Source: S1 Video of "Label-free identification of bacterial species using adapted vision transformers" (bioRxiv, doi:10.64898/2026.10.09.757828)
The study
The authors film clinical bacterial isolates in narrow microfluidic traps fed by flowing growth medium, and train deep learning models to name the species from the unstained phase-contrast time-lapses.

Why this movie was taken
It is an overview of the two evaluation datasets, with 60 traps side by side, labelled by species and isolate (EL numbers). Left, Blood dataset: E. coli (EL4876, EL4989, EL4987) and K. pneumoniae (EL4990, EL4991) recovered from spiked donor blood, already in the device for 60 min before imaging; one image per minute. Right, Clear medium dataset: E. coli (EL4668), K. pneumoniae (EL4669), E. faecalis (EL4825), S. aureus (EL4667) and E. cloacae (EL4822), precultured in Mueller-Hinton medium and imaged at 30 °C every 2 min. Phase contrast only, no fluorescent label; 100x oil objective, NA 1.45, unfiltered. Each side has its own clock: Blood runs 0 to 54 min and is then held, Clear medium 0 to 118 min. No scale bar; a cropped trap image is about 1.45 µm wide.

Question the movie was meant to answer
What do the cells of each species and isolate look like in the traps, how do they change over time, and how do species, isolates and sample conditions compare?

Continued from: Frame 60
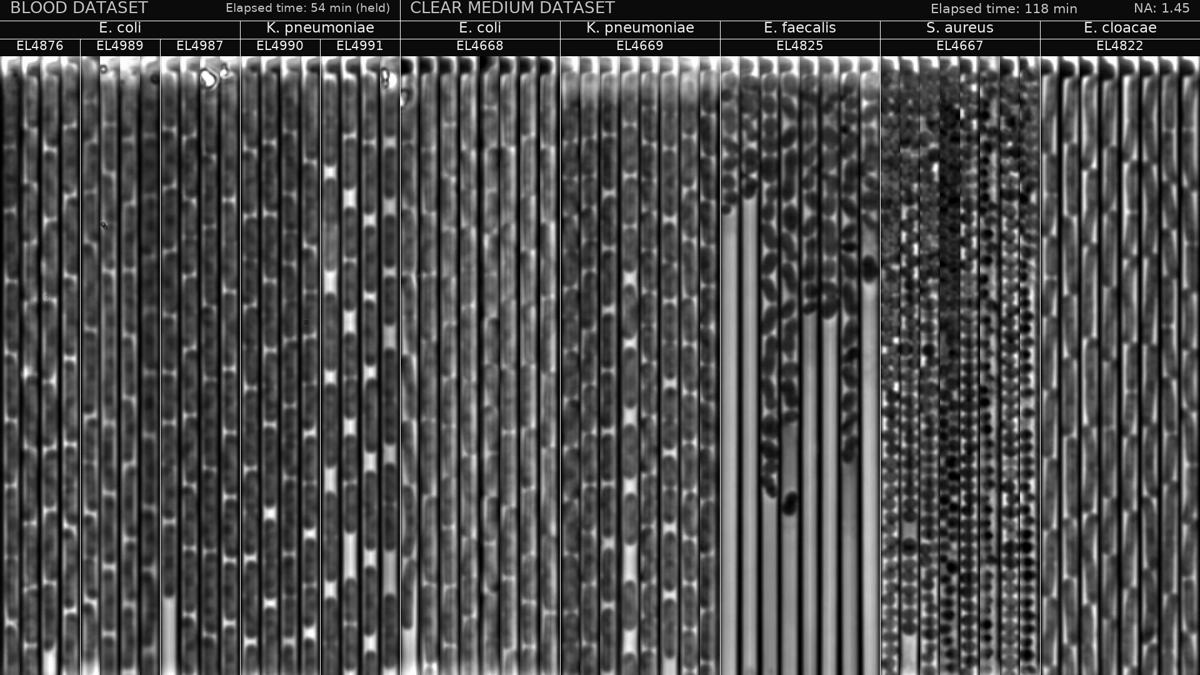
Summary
Each trap holds a bacterial file fed by flowing medium. Every cell elongates and divides, so growth adds up along the file, pushing outer cells toward the empty end and finally out of view. The rods grew near exponentially. All three blood *E. coli* isolates and *K. pneumoniae* EL4990 doubled in about 18–21 min; EL4991 took about 22–23 min. The clear-medium rods sped up over the first hour: *K. pneumoniae* from about 30–40 min to about 23 min, *E. cloacae* from about 25 to 21 min, *E. coli* from about 40 to 34 min. *E. faecalis* clusters lengthened only about 1.4–2.5-fold over 118 min, though cluster length misses growth absorbed by tighter packing. *S. aureus* files mixed division, a few arrivals and sudden outward pushes from within; one detached pair became four cells between 42 and 78 min. Full traps kept growing, so the flow evidently kept feeding them. Between 53 and 54 min one EL4987 trap lost its outer cells and all four EL4991 files stretched, probably through a brief change in flow or pressure.

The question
Partly answered. The 0 min frame already separates end-to-end *E. coli* and *K. pneumoniae* rods, oblique *E. cloacae* rods, ovoid clustered *E. faecalis* and small spherical *S. aureus*. Later frames add dynamics: from about 30 min clear-medium *K. pneumoniae* clearly outgrows *E. coli*, *E. cloacae* grows at least as fast, *E. faecalis* stays slow, and clear gaps mark many *K. pneumoniae* files. EL4991 has wider gaps than EL4990 and its cells elongate more slowly; the *E. coli* blood isolates look and grow alike. Sample condition cannot be isolated, because isolates differ between datasets. With one clear-medium isolate per species, species and isolate effects cannot be separated either.

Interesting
1. *K. pneumoniae* gaps persist while carried outward and can widen; the outermost gap in one clear-medium file roughly tripled from 32 to 94 min. An abrupt *E. coli* gap instead collapsed within 2 min. Capsule could hold cells apart; trapped fluid is the alternative, since gaps also appear in other species and EL4991's stretched within a minute. Confidence is high for persistence, low for capsule. Test with capsule-deficient mutants and fluorescent dextran exclusion.

2. The isolated *E. faecalis* pair shows no clear multiplication from 32 to 118 min, while the cluster behind it about doubles in length. It may be dormant, damaged or very slow. Confidence is moderate, because overlap could hide division. Test with viability dyes, fluorescent D-amino acids and longer imaging.

3. Clear-medium *K. pneumoniae* accelerates until it matches blood EL4991, so recovery after loading may explain much of its early difference from the blood set, which had 60 min more in the device. Clear-medium *E. coli* speeds up only slightly and never approaches the blood *E. coli*, so strain, medium or temperature probably matter there. Confidence is moderate. Test by growing both isolates under each condition.

